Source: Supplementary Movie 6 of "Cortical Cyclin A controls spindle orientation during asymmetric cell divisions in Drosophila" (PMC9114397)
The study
The authors film sensory organ precursor (pI) cells, which divide asymmetrically in the plane of the epithelium of the Drosophila pupal notum, and ask how the cell cycle, planar cell polarity (PCP) and spindle orientation are coordinated.

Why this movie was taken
It belongs to a set testing PCP genes. The pupae are dgo308/dgo380 mutants, which lack function of Diego, a core PCP protein. Cyclin A is tagged at its own gene with eGFP (CycA::eGFP), shown here in greyscale in one panel; brighter means more Cyclin A. No separate sensory cell or DNA marker is listed for this genotype. Live imaging at 16-17 h after pupal formation; posterior is on the right. The authors' general method is spinning-disk z-stacks with 1 µm steps every 3 min, but the interval is not stated for this movie. The file has 50 frames; no clock or scale bar is visible in the first and last frames. Any arrow was added by the authors.

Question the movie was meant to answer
Without Diego function, where is Cyclin A within pI cells over time, and how does its distribution relate to the antero-posterior axis?

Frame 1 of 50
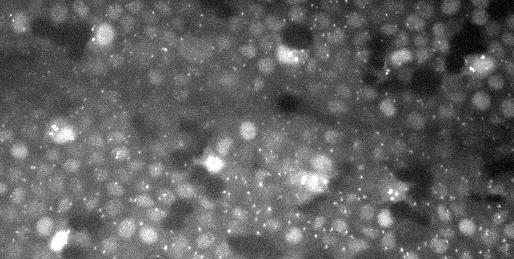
The dorsal thorax epithelium of this pupa is a sheet of epidermal cells in which scattered sensory organ precursors (pI cells) each divide once into unlike daughters, pIIa and pIIb, founding a bristle organ. Cyclin A builds up through G2, activates Cdk1 to help drive entry into mitosis, and is destroyed by APC/C early in mitosis, so its loss also reports mitotic progress. In normal notum, core PCP proteins set the division axis: Frizzled and Dishevelled concentrate at the posterior side, Van Gogh and Prickle at the anterior. Diego normally supports the Frizzled-Dishevelled side, so its loss tests whether PCP governs where Cyclin A sits in the pI cell before division.

The tissue now holds cells with very different Cyclin A levels. Many epidermal cells show round, moderately labelled nuclei. A few scattered cells are far richer in Cyclin A, and their spacing suggests late-G2 pI cells, though no marker confirms this. Some bright cells also contain bright puncta, possibly vesicles or autofluorescent granules rather than Cyclin A. The dark patches may be cells low in Cyclin A or tissue outside the imaged planes. I see no convincing cortical crescent of Cyclin A and no clear division yet, so this is the baseline.

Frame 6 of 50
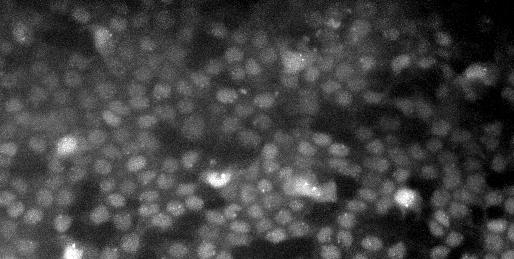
The Cyclin A-rich cells, probably pI cells, are still holding their Cyclin A, which suggests that APC/C-driven destruction has not yet begun in them and that they remain in G2 or very early mitosis. Several keep their places in the sheet through the interval, and none shows a lasting loss or splits into daughters. The central one looks cup-shaped at frame 6, with a dim notch on a lateral side; the notch is brief, so an overlapping structure or a change in nuclear shape explains it better than cortical polarity. Its posterior neighbour now has a bright core within a broader, angular area of weaker signal, probably nucleus and cytoplasm of a cell that has not rounded. Further posterior, another rich cell looks rounder and more evenly filled, possibly as its nucleus fills the plane.

The abrupt replacement of scattered puncta and large nuclei by many smaller, crowded nuclei reflects a change in imaging plane, not Cyclin A turnover. The new plane is probably deeper in the epithelium, so it says little about Cyclin A at the apical cortex, where a crescent would be expected.

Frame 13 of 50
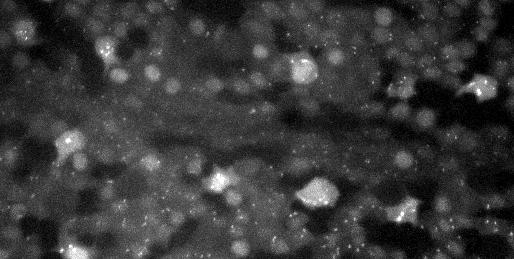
Cyclin A begins to gather at one side of two Cyclin A-rich cells, probably pI cells, while their total stays high, as expected at the end of G2. In normal pI cells Cyclin A collects at the apical-posterior cortex in late G2 and early prophase (PMC12084343). Here, in the cell just posterior to the central one, bright granules join by frame 12 into a line along its lower, anterior side, which becomes a row of spots along the lower edge at 13. In the upper cell a short line lies on its upper side at 12-13, nearly at right angles to the antero-posterior axis. Both fit a cortical pool laid down off the normal posterior side, although clustered granules remain possible after so brief a view.

The first of these cells also changes from angular to swollen, keeping an anterior taper. Its nucleus is simply no brighter than its cytoplasm, so the even fill does not mean the nuclear envelope has opened.

The abrupt loss of small epidermal nuclei at frame 12 reflects focus; the new plane is probably more apical, which may be why these lines now appear. The more posterior rich cell still looks angular here.

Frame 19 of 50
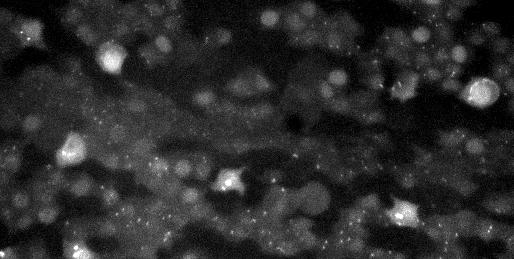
Two of the Cyclin A-rich cells, probably pI cells, go from late G2 through mitotic entry to Cyclin A destruction. Cyclin A first floods each nucleus, leaving a dimmer cytoplasmic rim, then evens out across a rounded cell as the nuclear envelope presumably breaks down, and falls to a faint disc within one or two frames. The upper cell leads the lower by about one frame. Neighbours keep their signal, so APC/C-driven degradation explains this better than bleaching or focus. The nucleus sits toward the anterior in the lower cell but mainly to one lateral side in the upper.

Two other cells now show what look like cortical crescents of Cyclin A, and neither faces posterior. In the far-posterior cell, clustered spots join at frame 18 into a line that by 19 is a thin arc on the anterior, upper side. In the lower-anterior cell, a line on the anterior edge at 16-17 becomes an arc along the lower, anterior side at 18-19. Without Diego, pI-like cells can therefore still gather Cyclin A at one side, but not reliably the posterior one. The anterior-upper cell carries spots without a clear arc. All three are rounding, apparently next to enter mitosis, while the star-shaped cells remain in probable G2.

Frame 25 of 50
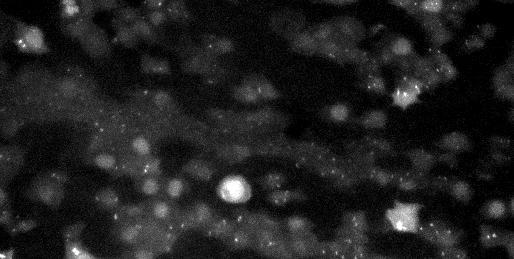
Three more Cyclin A-rich cells, probably pI cells, go through the same sequence at staggered times, so each seems to run on its own clock. The anterior-upper cell leads, the far-posterior cell follows within about a frame, and the lower-anterior cell is close behind. In each, Cyclin A surges into the nucleus for a frame or two, spreads through the round cell as the envelope presumably breaks down, then fades within two or three frames, consistent with APC/C-driven destruction in prometaphase. The off-axis arcs of the far-posterior and lower-anterior cells are gone by frame 20, just as their nuclei fill, so the visible cortical pool ends before Cyclin A disperses. A faint oblique streak in the lower-anterior cell at 23 might be spindle-related, but it is too weak to give a division axis.

The star-shaped central cell rounds up within a frame. At frame 24 a bright patch lies against its lower, anterior edge, possibly a short crescent or merged granules, and by 25 Cyclin A concentrates in its nucleus, so import continues without Diego. In the two posterior star-shaped cells, bright spots are lining up, in the lower one along its lower side, perhaps the start of a cortical line.

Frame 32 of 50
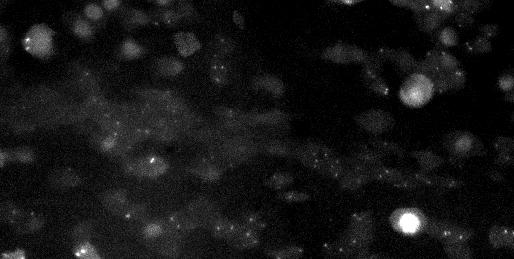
The remaining Cyclin A-rich cells, probably pI cells, follow the same staggered route into mitosis, and two gather Cyclin A at their edges first. In the upper posterior star-shaped cell, spots stretch into short bright lines by frames 26-28, one on the anterior side and another on the posterior side, so its cortical pool looks split rather than posterior only. In the lower one, a thin line runs along the concave anterior, lower edge at 28-29 and joins a bright cluster at the lower side. These are probably misplaced crescents, though granules contribute. The lines fade as the nuclei fill at 30-31.

The upper posterior cell rounds by 29, concentrates Cyclin A in its nucleus, then spreads it through the cell by 32. The lower one rounds about a frame later and still holds nuclear Cyclin A. The central cell holds a very bright nucleus for a few frames, evens out at 28, is a faint disc at 29 and is no longer visible by 30, consistent with rapid APC/C-driven destruction after envelope breakdown. A second anterior-upper cell, nearer the anterior edge, is only beginning to round.

Several epidermal cells also go from a compact labelled nucleus to a wider faint disc, then lose signal, so they too are probably dividing. None of those I can follow closely shows such a line.

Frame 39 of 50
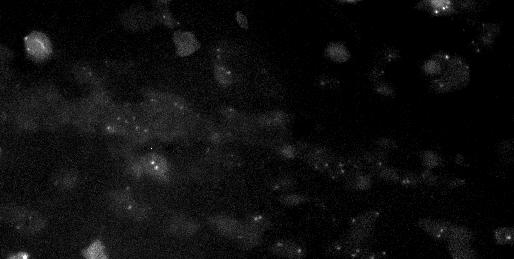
The two posterior star-shaped cells, probably pI cells, have now completed Cyclin A destruction. The upper one, already evenly filled, dims within one frame and is undetectable by frame 34. The lower one follows a frame later: its bright nucleus disperses by frame 33, probably at envelope breakdown, and its even disc is gone by frame 35. No line remains at either cell's edge once Cyclin A has dispersed. Mitotic Cyclin A turnover therefore seems intact without Diego, but division axis and daughters remain invisible.

The second anterior-upper cell now gathers Cyclin A into what is most likely a cortical crescent. A short streak appears inside its outline at frame 37, lengthens at 38 and by 39 is a thin arc on the posterior, upper side, while two bright dots stay at the anterior edge. The arc looks set in from the outline, as expected if the apical surface is smaller than the rounding body below it. A nuclear-envelope fold is less likely, because the same sequence of spots, line and arc marks the cortex of normal pI cells. This crescent is tilted but still faces roughly posterior, unlike the anterior arcs seen earlier, so loss of Diego seems to loosen the direction rather than fix a new one.

Several epidermal cells repeat the compact-nucleus, wide-disc, loss sequence at different times.

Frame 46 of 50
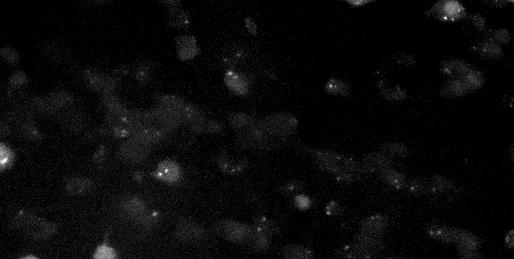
The second anterior-upper cell, probably a pI cell, now goes through mitotic entry. Its Cyclin A crescent is still a clear arc on the posterior, upper side at frame 40, tilted roughly 40 degrees from the antero-posterior axis, and is gone at 41 as the cell rounds further. Cyclin A then concentrates in the nucleus, and by 43 that nucleus lies toward the anterior, with a wider, dimmer cytoplasmic rim posteriorly, away from where the arc lay. The signal evens out by 44, presumably at envelope breakdown, fades sharply by 45 and is essentially gone by 46. Neighbours persist, so APC/C-driven destruction again explains the loss best. The visible cortical pool thus ends about four frames before Cyclin A disperses; the movie cannot show whether it moves to the nucleus or is released. The division axis remains unknown.

A Cyclin A-rich cell cut by the anterior edge of the field shows a bright oblique line at 45-46, possibly another crescent, but too little of the cell is in view to place it.

Among epidermal cells, one near the posterior goes from nucleus to wide disc to loss between frames 41 and 45, without a visible line. The central granule-rich cell becomes rounder and more compact, while the lower-anterior one keeps its Cyclin A, so entry remains asynchronous.

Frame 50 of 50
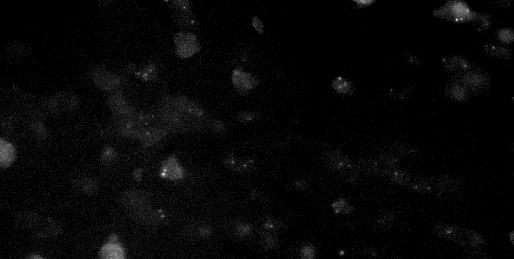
Cyclin A destruction continues cell by cell to the end. The Cyclin A-rich cell cut by the anterior edge of the field, probably a pI cell, concentrates Cyclin A in its nucleus by frame 48, spreads it evenly by 49, presumably at envelope breakdown, and dims by 50. APC/C-driven destruction has probably begun. The bright line it carried is no longer visible once the nucleus fills, the same order as in the other cells, but part of this cell lies outside the field, so I can't assess its polarity.

Among the epidermal cells, one compact nucleus near the centre becomes a faint disc by frame 47 and is gone by 48. Far posterior neighbours concentrate Cyclin A in nuclei, then show wide, faint discs at 50; a lower-anterior cell also disperses its signal.

The central granule-rich cell becomes triangular, so its earlier rounding did not mark mitotic entry. It and other rich cells remain probably in G2.

Without Diego, nuclear entry and timely loss of Cyclin A evidently persist, and so does the gathering of Cyclin A at one side of the cell beforehand. What appears unreliable is its direction: the clearest arcs in this movie faced anterior, lateral or obliquely posterior. No spindle or daughters are visible, so their effect on the division axis is unknown.

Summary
In the notum epithelium, scattered Cyclin A-rich cells, probably pI cells, accumulate Cyclin A through G2, use it with Cdk1 to help drive mitotic entry, then destroy it through APC/C. Early on (frames 1-11) these cells, many of them angular, kept their Cyclin A, in planes probably too deep for most of that time to show the apical cortex. From about frame 12, bright spots in several cells joined into a line or arc at one side. The cells then rounded, Cyclin A surged into the nucleus for one to a few frames, spread evenly, presumably at nuclear envelope breakdown, and faded. Two cells did this by about frames 19-20, three more by 24-25, the central cell by 30, the two posterior star-shaped cells by 34-35 and a second anterior-upper cell at 43-46; one at the anterior edge was fading at 50. Even dispersal to loss took about two frames, or 6 min if the usual 3 min interval applies. Epidermal cells showed a fainter version, without a visible line. Nuclear entry and destruction of Cyclin A therefore don't need Diego. Overall brightness falls more than tenfold through the movie, so levels can't be compared between distant frames.

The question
Without Diego, pI-like cells hold Cyclin A in cytoplasm and nucleus in G2 and still form what are most likely cortical crescents just before mitosis, but these are not consistently posterior. The clearest lie on the anterior, upper side of the far-posterior cell (frames 18-19), the anterior then lower-anterior side of the lower-anterior cell (16-19), and the posterior, upper side of the second anterior-upper cell (37-40). Less certain lines lie laterally in the upper cell (12-13), along the lower, anterior side of the lower cell (12-13) and the lower posterior cell (28-29), and at both ends of the upper posterior cell (26-28). The authors' legend likewise describes a crescent misoriented to the antero-posterior axis in some pI cells. Normal pI cells place Cyclin A at the apical-posterior cortex in late G2 and early prophase (PMC12084343); in the three control cells I compared, the arc lay posteriorly in two and strongly to one side in the third, so only the anterior-facing arcs here clearly depart from that range. Cyclin A then fills the nucleus, disperses and is lost. The nucleus was not consistently anterior. No pI marker, cortical marker or visible spindle is present, so effects on division axis can't be judged.

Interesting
First, Diego loss seems to disturb where the crescent forms more than whether it forms. In the study's *dsh1* movie the mutant cell shows dots but no arc, which suggests that Dishevelled is needed to recruit Cyclin A and Diego mainly helps to aim it. Confidence is good that off-axis arcs occur, moderate for this interpretation. Imaging Cyclin A with Frizzled or Dishevelled in *dgo* mutants would show whether the crescent follows a misplaced Frizzled domain, and whether the two lines in the upper posterior cell are a split domain.

Second, the clearest arcs vanished about three or four frames before Cyclin A dispersed, as the nucleus filled. The cortical pool could be released into the nucleus or lost locally. Confidence is moderate for the order, low for cause, because a bright nucleus can hide a weak arc. Photoconverting cortical Cyclin A would separate these.

Third, angular cells usually rounded before or during the nuclear surge, before Cyclin A dispersed, so rounding may begin before envelope breakdown. Confidence is moderate for the order, low for cause. Imaging Cyclin A with myosin and a nuclear envelope marker, then inhibiting Cdk1 or Rho kinase, would test it.

